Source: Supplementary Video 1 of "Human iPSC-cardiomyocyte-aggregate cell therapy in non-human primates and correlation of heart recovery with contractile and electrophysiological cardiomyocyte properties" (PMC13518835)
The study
The authors differentiate human induced pluripotent stem cells into cardiomyocytes as free-floating aggregates in stirred suspension culture, keep them in culture for a further period, and inject them undissociated into infarcted hearts of cynomolgus monkeys. Two reporter lines from the same parental line, "Amber" and "Ruby", are compared in culture and after injection.

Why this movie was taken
It is part of the basic description of the cell product at checkpoint 2 (differentiation day 18 to 34), the stage used for transplantation. It shows aggregates of the Amber line, which constitutively expresses the fluorescent protein Venus; the film is greyscale light microscopy, so no fluorescent marker is displayed. Single panel; no stimulation or drug is mentioned for this movie. Scale bar (white, lower right) 200 µm. The frame interval and real duration are not stated, and no clock is printed.

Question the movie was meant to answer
What do the aggregates look like at this stage (shape, outline, surroundings), and do they show any mechanical activity?

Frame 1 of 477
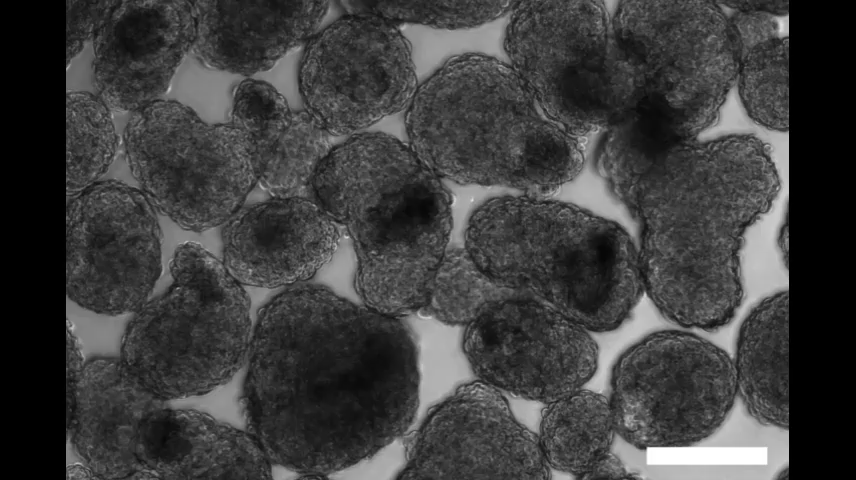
These are free-floating microtissues of human iPSC-derived cardiomyocytes, each probably containing hundreds to thousands of cells held together by cadherin junctions and self-made matrix. In such cells, a spontaneous action potential opens L-type calcium channels, calcium release from the sarcoplasmic reticulum amplifies the signal, and sarcomeres shorten. Gap junctions pass the depolarisation on, so an aggregate can twitch as one unit. Immature iPSC-derived cardiomyocytes usually pace themselves, so no stimulus should be needed; the film tests whether these aggregates do so at the stage used for transplantation.

The aggregates are compact and intact, mostly round to oval and roughly 120–300 µm across. Cells at the surface bulge slightly, giving a finely scalloped but continuous rim, and the medium holds only a few loose rounded cells, so there is little sign of shedding or disintegration. Several aggregates are bilobed or waisted, probably because neighbours fused and have not rounded up fully, though uneven growth could do the same. Dark patches mark where more tissue blocks the light, through thickness or overlap; without a viability stain they cannot be read as dead cores. A single frame cannot reveal beating, so this one serves as the reference shape for judging contraction.

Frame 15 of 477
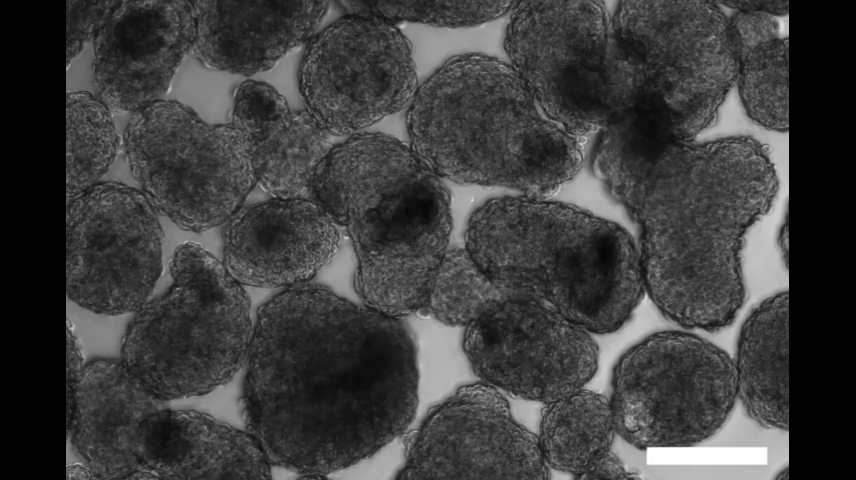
Several aggregates are probably finishing or starting twitches, each in its own time. The large waisted aggregate seems to complete a relaxation already under way at the start: within about three frames its lower lobe's free edge spreads outward by 2–3 µm and its upper lobe draws in. The out-of-focus flank of the aggregate overlapping it retreats by several micrometres, quickly at first and then as a slow creep. This fits SERCA returning calcium to the sarcoplasmic reticulum, cross-bridges releasing and stretched tissue recoiling. The first frame may therefore not show every aggregate at rest, as I had assumed.

Other tissues move at other moments. The elongated aggregate near the centre shifts by about 2 µm around frames 3–5, the dark bud of the large rounded aggregate facing the flank draws back by about 3 µm near frame 8, and the domed aggregate beside the oval one settles by about 3 µm near frame 12. Stage drift would carry all of them together. No aggregate has yet gone out and back, so single steps are not proven beats, and contact could pass motion between neighbours. Rims remain continuous.

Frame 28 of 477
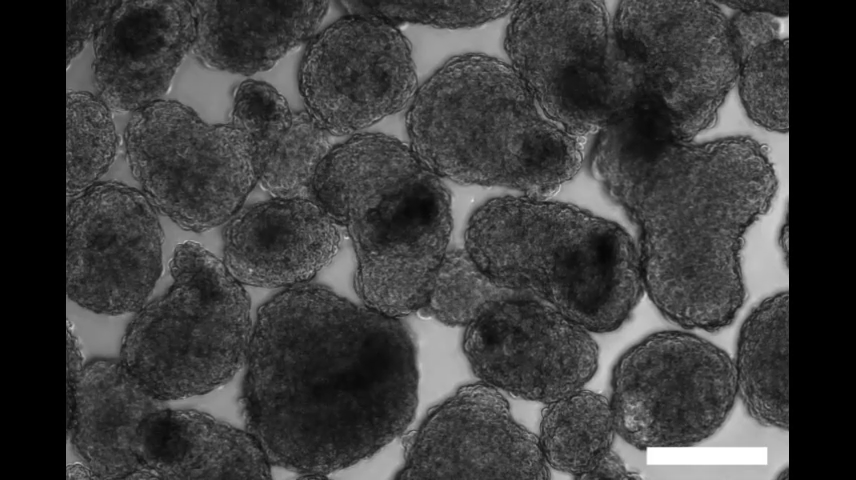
Two aggregates now complete an out-and-back movement, the first good evidence of twitching. The elongated aggregate slides back by about 2 µm around frames 17–21, reversing the shift it made near frame 4, and the rim of an aggregate cut by the field edge steps back by about 2 µm at frame 27, some 16 frames after it had stepped the other way. A held displacement followed by return fits cross-bridges kept engaged while calcium stays high, then detaching as SERCA and sodium-calcium exchange clear it.

The lobes and waist of the large waisted aggregate are nearly quiet, as in diastole, when calcium is low. Its partner's out-of-focus flank is less still: it spreads outward by roughly 3 µm until about frame 25, in step with a further aggregate overlapping the partner from the other side. That neighbour may be tugging it, so this creep need not be the pair's own relaxation. If these cells pace themselves, their membranes may now be depolarising slowly toward threshold, but this is invisible here.

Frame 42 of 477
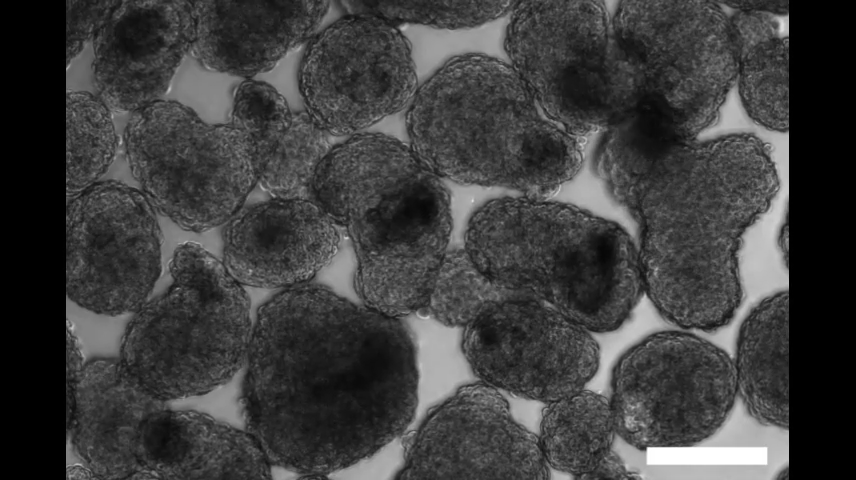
The waisted aggregate and its overlapping partner start a contraction. After a slight inward creep they move abruptly at frames 39–42: the partner's out-of-focus flank draws in by about 7 µm, the free edge of the lower lobe pulls inward by about 3 µm, the upper lobe swings outward and the dark overlap narrows. This reverses the opening displacement, so the first frame probably caught this pair late in relaxing from a similar beat.

Quiet followed by fast movement fits spontaneous pacing: the membrane reaches threshold, calcium enters and triggers further release, and sarcomeres shorten together. Passive settling now looks unlikely. Which of the two generates the force, and whether they are electrically coupled or one simply tugs the other, remains unclear.

Other aggregates start moving a few frames earlier. A dark aggregate at the field edge, far from the pair, pushes its rim out by about 3 µm from frame 36 or 37, and the oval aggregate beside the elongated one begins to lengthen at about the same time. Distinct onsets in tissues without contact suggest separate pacemakers rather than a field-wide beat.

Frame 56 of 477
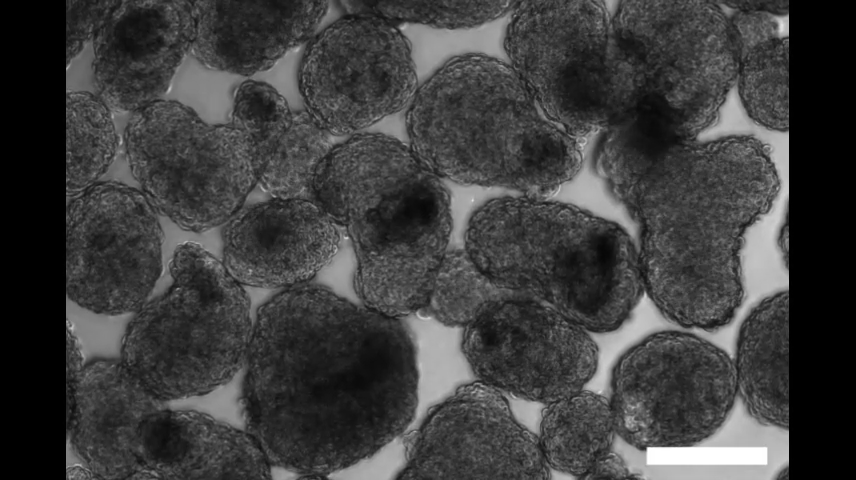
The pair holds its contraction for most of this interval and begins to relax only in the last few frames. The flank and lobes stay near their shortened positions until about frame 54; then the upper lobe draws back in and the lower lobe's free edge has regained roughly 2 µm of its 3–4 µm travel by the end. A sustained shortening followed by prompt release fits cross-bridges that stay engaged while calcium remains high and detach once SERCA and the sodium-calcium exchanger clear it. Unbroken rims suggest elastic tissue that deforms without tearing.

Other aggregates beat on their own schedules. The dark aggregate at the field edge pulls its rim back by frame 54, completing a twitch of about 16 frames. The domed aggregate beside the oval one pushes its dome out by about 3 µm at frames 47–49 and stays displaced, while the oval aggregate begins to shorten back. The field therefore shows no shared rhythm, as expected if each aggregate, or touching group, has its own pacemaker.

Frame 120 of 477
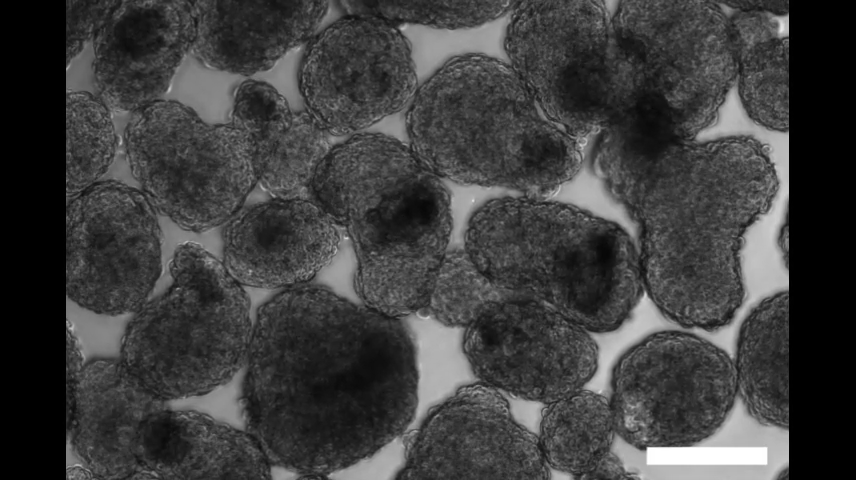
The pair finishes relaxing, rests, and then completes a second contraction. It is back at length by about frame 60. At frames 92–95 the flank draws in by several micrometres, reaching 9–10 µm by about frame 99, and the lower lobe's free edge retracts by about 4 µm; both stay there for some 15 frames and release within three or four frames near frame 109. The two onsets lie about 53 frames apart without any stimulus, which strongly suggests spontaneous pacing.

Other tissues beat separately. The elongated aggregate and the central waisted one beside it step by 2–3 µm together at frames 61–64 and return over frames 76–90, so they may share excitation or simply push each other. The bud of the large rounded aggregate moves out at frame 68 and starts back at 80. The domed aggregate releases near frame 62, then twitches again from 103 to 118.

The flank also spreads outward by about 3 µm from frame 83, just as the further aggregate overlapping the partner shifts, so that neighbour probably tugs it. Two beats per tissue cannot establish regular rhythm, and without a clock no rate can be given.

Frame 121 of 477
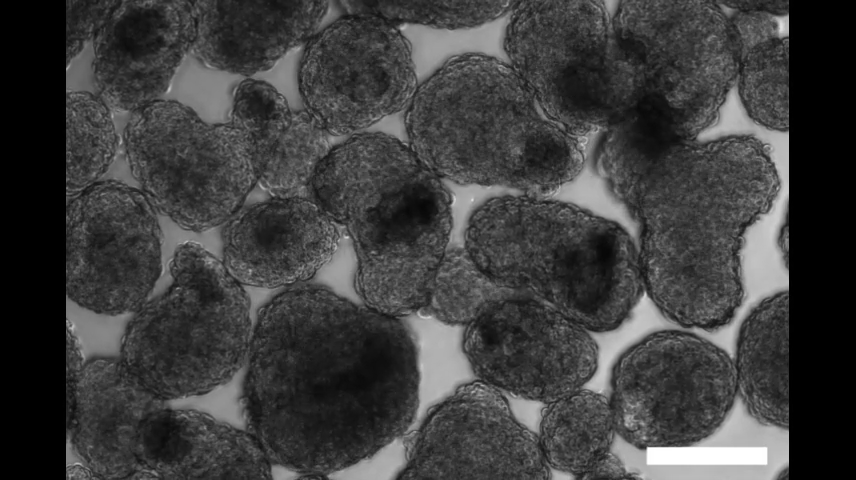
The waisted aggregate and its partner jump from their relaxed shape towards the contracted one within a single frame. The partner's out-of-focus flank lies several micrometres closer to the waisted aggregate, and the upper lobe shifts slightly outward, as at the earlier contraction. Rims of several separate aggregates shift too, by a few micrometres at most, including the elongated ones near the centre. Much of the field stays put, so stage drift does not explain it.

Taken as live motion, this would be a new spontaneous twitch, with calcium-driven sarcomere shortening in several aggregates at nearly the same time. I doubt that: earlier movements built up over several frames, and aggregates without tissue contact should have no shared pacemaker. A cut or restart in the recording, joining two phases of the beat, is probably the better explanation, so I would not count this as a beat or use it for timing. Later frames repeating the first sequence would support that.

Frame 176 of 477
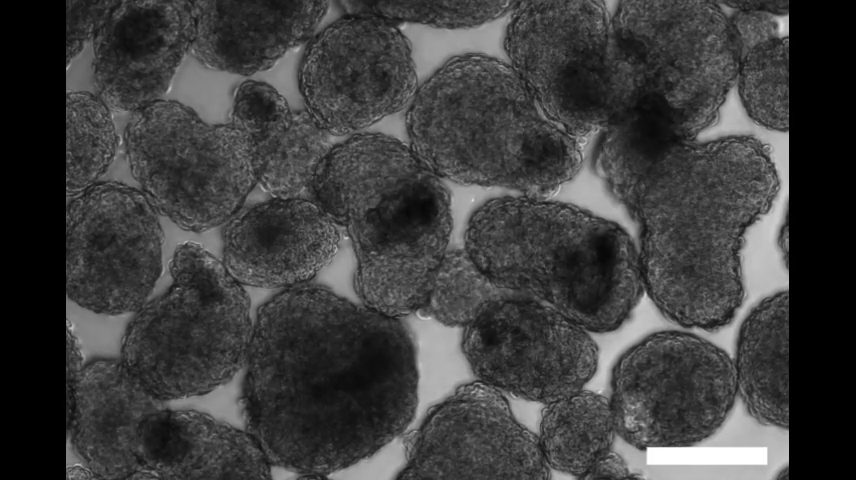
The waisted aggregate and its partner go through what looks like one relax, rest, contract and early-release cycle, in the order and frame spacing of the opening beat. The partner's out-of-focus flank moves outward, the pair rests, then at about frames 158–161 the flank draws in and the lower lobe's free edge retracts by about 3 µm. The contraction is held for some 15 frames, and by the end the lower lobe has already regained much of its length.

A regular pacemaker, with calcium release and SERCA reuptake repeating on schedule, could produce this. However, other aggregates repeat their opening events at the same lag too: the elongated one shifts by about 2 µm and returns, the dark aggregate at the field edge twitches around frames 156–172, and the domed one starts at about frame 167. Tissues without contact would not be expected to restart their separate rhythms together. The recording therefore probably restarted at the jump, and I would not count this as an independent beat.

The rims remain unbroken, consistent with elastic, reversible deformation.

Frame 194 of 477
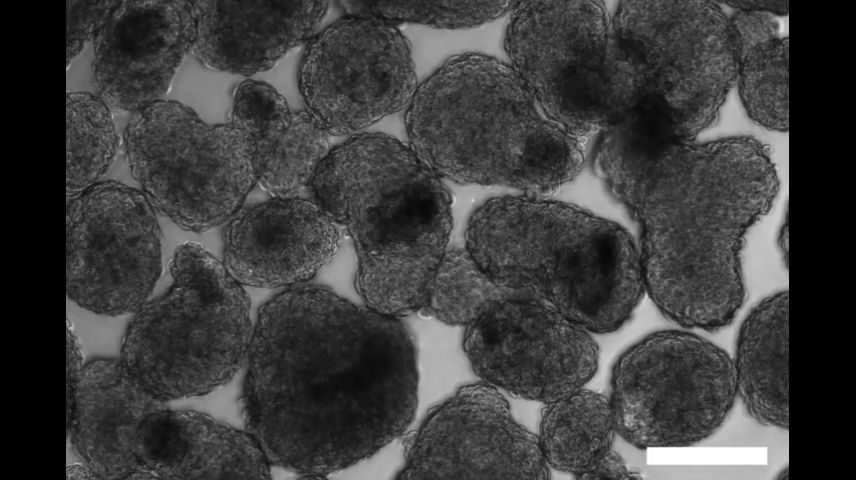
The elongated aggregate near the centre and the waisted tissue beside it probably contract together. At frames 181–185 the elongated aggregate shifts by about 2 µm, exposing more of the fold beside the small out-of-focus aggregate. In the same few frames the central waisted aggregate's upper part moves by 2–3 µm and the far flank of its lower lobe draws in by about 2 µm, deepening the waist. Both then hold the new shape. Inward movement on the side away from the elongated aggregate is not what a simple push would give, so the waisted tissue may shorten itself. Shared excitation through gap junctions could explain the timing, but contact cannot be excluded.

Elsewhere the timing differs. The large waisted aggregate finishes relaxing in the first few frames and then rests, the domed aggregate releases near frame 181, and the bud of the large rounded aggregate moves out by about 3 µm at frame 187. This is consistent with a separate pacemaker in each group. It adds no independent evidence of rhythm, since this stretch may repeat the film's opening.

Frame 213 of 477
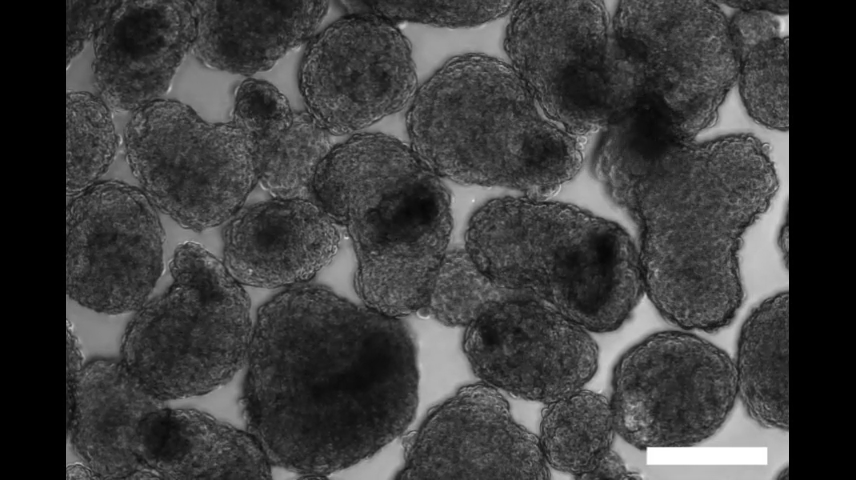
The waisted aggregate and its partner begin another contraction at the very end. From about frame 203 the flank spreads outward by 2–3 µm, in step with the further aggregate overlapping the partner, while the lobes stay quiet. Then, at frames 212–213, the flank reverses inward, the upper lobe swings outward, the lower lobe's free edge draws in by about 3 µm and the dark overlap narrows. This fits slow diastolic depolarisation reaching threshold, then rapid calcium release and shared sarcomere shortening.

This onset follows the previous one by about 53 frames and comes at the same lag after the jump as the one near frame 93 after the film's start. If the recording restarted, it is a replay of that beat, not a new one.

The elongated group relaxes earlier in the interval. The central waisted aggregate returns by frame 203, and the elongated one slides back by nearly 2 µm more gradually, to about frame 207. Their displacement was therefore reversible, as expected of a twitch followed by calcium clearance. Their recovery precedes the pair's onset, which supports separate timing.

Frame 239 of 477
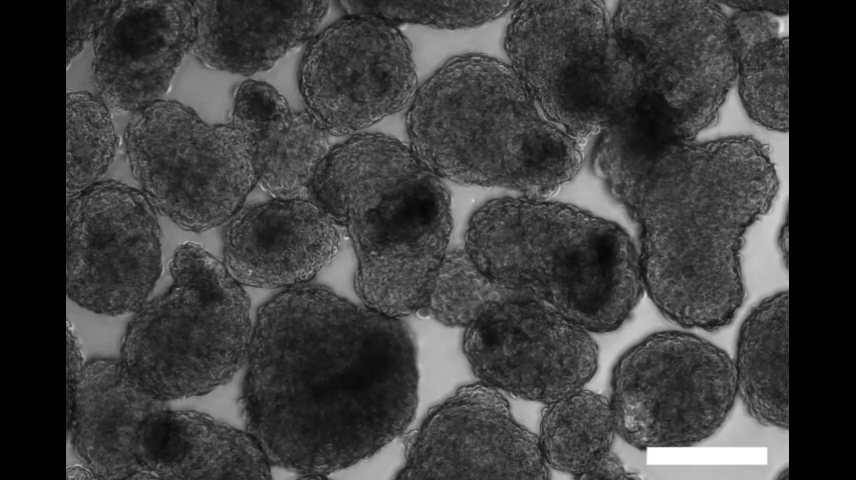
The waisted aggregate and its partner complete the contraction begun just before the previous note and relax. The pair stays near its shortened shape until about frame 226, with the flank drawing in a little further at first. Then, within three or four frames, the lower lobe's free edge spreads outward by about 3 µm, the flank retreats by some 4 µm, and the dark overlap broadens again. A slower outward creep of the flank follows.

This supplies the relaxation missing from the last note. Release is nearly as quick as onset, with a plateau of about 15 frames between them, so the main delay lies in how long the tissue stays contracted. That fits calcium remaining high through a long action potential, then cross-bridges detaching once it is cleared and elastic recoil restoring the lobes, but neither voltage nor calcium is reported here.

The domed aggregate makes its own twitch: its dome moves out by about 3 µm around frame 222 and returns by the end. The elongated aggregate's group has largely settled.

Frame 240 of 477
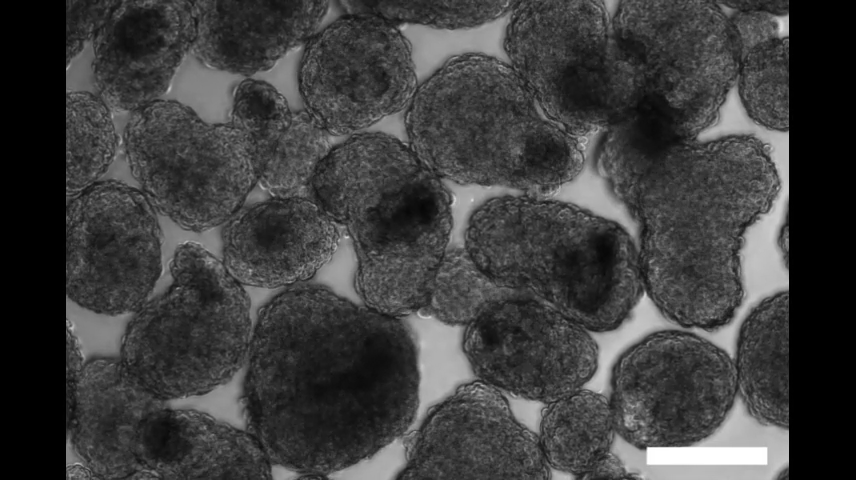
No new contraction can be claimed here: the recording has almost certainly restarted. Between two adjacent frames the waisted aggregate's upper lobe shifts outward and its partner's out-of-focus flank moves closer, while the elongated aggregate, the domed one and the budded rounded one also change position. The same tissues jumped in the same way at frame 121, 119 frames ago. Aggregates without tissue contact should not share a pacemaker, and the earlier contractions built up over several frames, so a playback loop explains this far better than a synchronous calcium-driven twitch.

The beats I described after frame 121 are therefore probably replays of the opening ones. The pair's onsets near frames 40 and 93 both lie within the first pass, about 53 frames apart, so they remain two separate contractions. Spontaneous activity in this pair is well supported, but later passes cannot show that it is sustained.

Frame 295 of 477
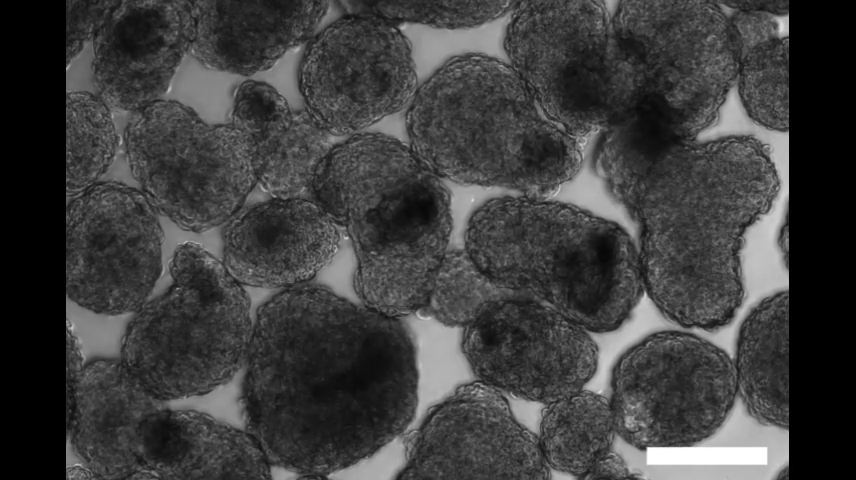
The waisted aggregate and its partner replay the opening beat rather than make a new one. The flank and upper lobe finish relaxing, the pair rests, and at about frames 277–280 the flank draws in while the lower lobe's free edge retracts by about 3 µm and the dark overlap thins to expose the border beneath it. The contraction is held until about frame 293, and release is well advanced by the end. Both the onset and the release fall at the same lag after the restart as in the first pass, which supports the loop.

The repeat makes the sequence easier to read: rest, rapid shortening, a held plateau and quick release. That order fits diastole, regenerative calcium release spreading through coupled cells, then calcium clearance and cross-bridge detachment. It cannot show steady pacing or which partner pulls.

The dark aggregate at the field edge and the domed aggregate also replay their own twitches, starting near frames 275 and 286. No aggregate visibly splits or sheds cells.

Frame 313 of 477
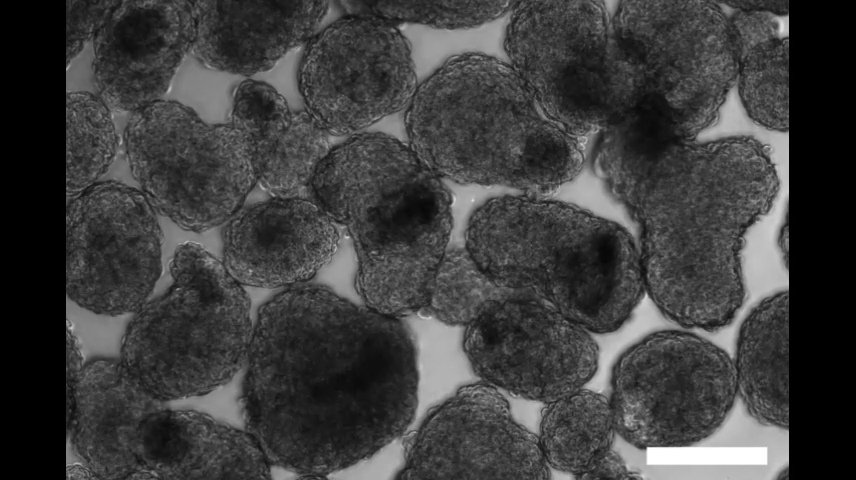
The elongated aggregate near the centre and the waisted aggregate beside it probably contract together, on another pass of the same clip. At frames 299–304 the elongated aggregate shifts by about 2 µm, uncovering the fold beside the small out-of-focus aggregate, and in the same few frames the central waisted tissue moves by 2–3 µm and tightens its waist. Both hold the new shape to the end. A rapid step and plateau fits calcium-triggered sarcomere shortening held until calcium is cleared. The near-simultaneous onset could mean electrical coupling within this touching group, although tilting or tugging remains possible. The same steps came at the same lag in earlier passes, so they add no independent beat.

The large waisted aggregate and its partner finish relaxing within the first few frames and then hardly move. The bud of the large rounded aggregate starts outward near frame 306, after the elongated group has stepped. Such offsets between neighbours argue against one pacemaker for the whole field.

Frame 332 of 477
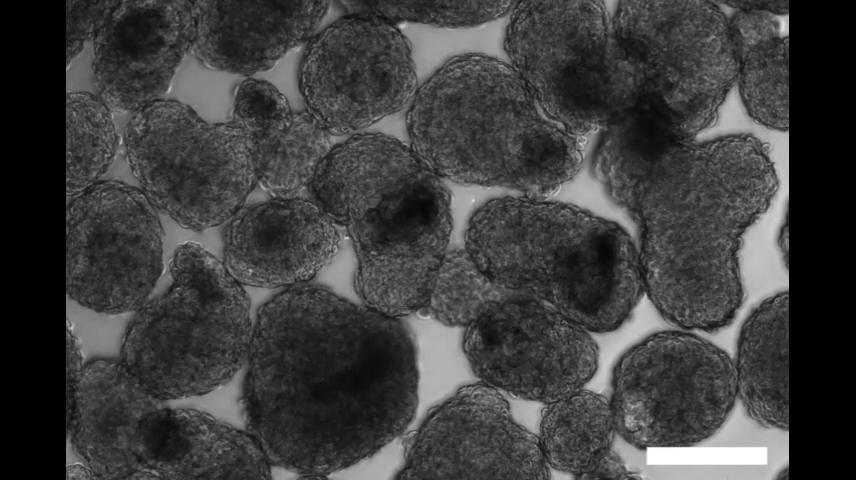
The waisted aggregate and its partner contract again, replaying the onset seen at frame 213. The lobes rest for almost the whole interval, while the flank spreads slowly outward with the further aggregate overlapping the partner. Then, at frames 331–332, the flank reverses inward, the upper lobe swings outward, the lower lobe's free edge starts to draw in, and the thinning overlap exposes the waisted aggregate's border. Such joint shortening after a long rest fits a pacemaker potential reaching threshold and triggering calcium release through coupled cells. The match at the same lag after a restart supports the loop, so this is no new beat.

The elongated aggregate appears to touch the waisted one, yet it made its step roughly 30 frames earlier and has by now slid back to its resting place, as has the central waisted tissue. Apparent contact is therefore not enough to synchronise the two groups: probably few or no gap junctions have formed there, unless they only overlap in depth.

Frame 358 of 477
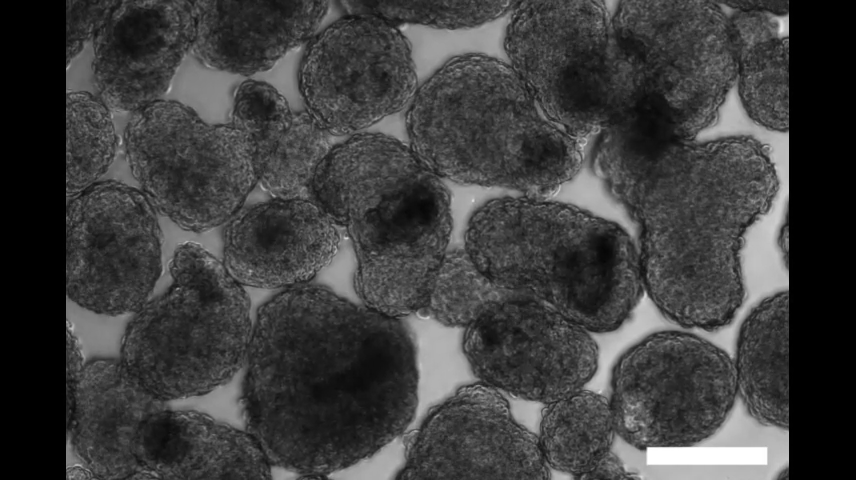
The waisted aggregate and its partner hold, then relax from, the contraction that began just before the previous note. They stay near their shortened shape until about frame 345; then, within three or four frames, the lower lobe's free edge moves out by about 3 µm, the flank retreats by some 4 µm and the dark overlap broadens. A slow outward creep of the flank follows. Cross-bridges thus seem to let go fairly quickly once calcium falls, after a long plateau. In other iPSC-derived cardiomyocytes the calcium rise and decline are slower than in adult cells, partly because a regular T-tubule network is missing [PMC5808345]; that may prolong the plateau here, but without a time scale it cannot be tested.

The same release came at the same lag after the earlier restart, so this is a replay rather than a new beat. If the loop is 119 frames long, the next restart should fall at frame 359.

The domed aggregate also replays its twitch, with its dome out from about frame 341 and back by the end. The elongated aggregate shows no new full beat.

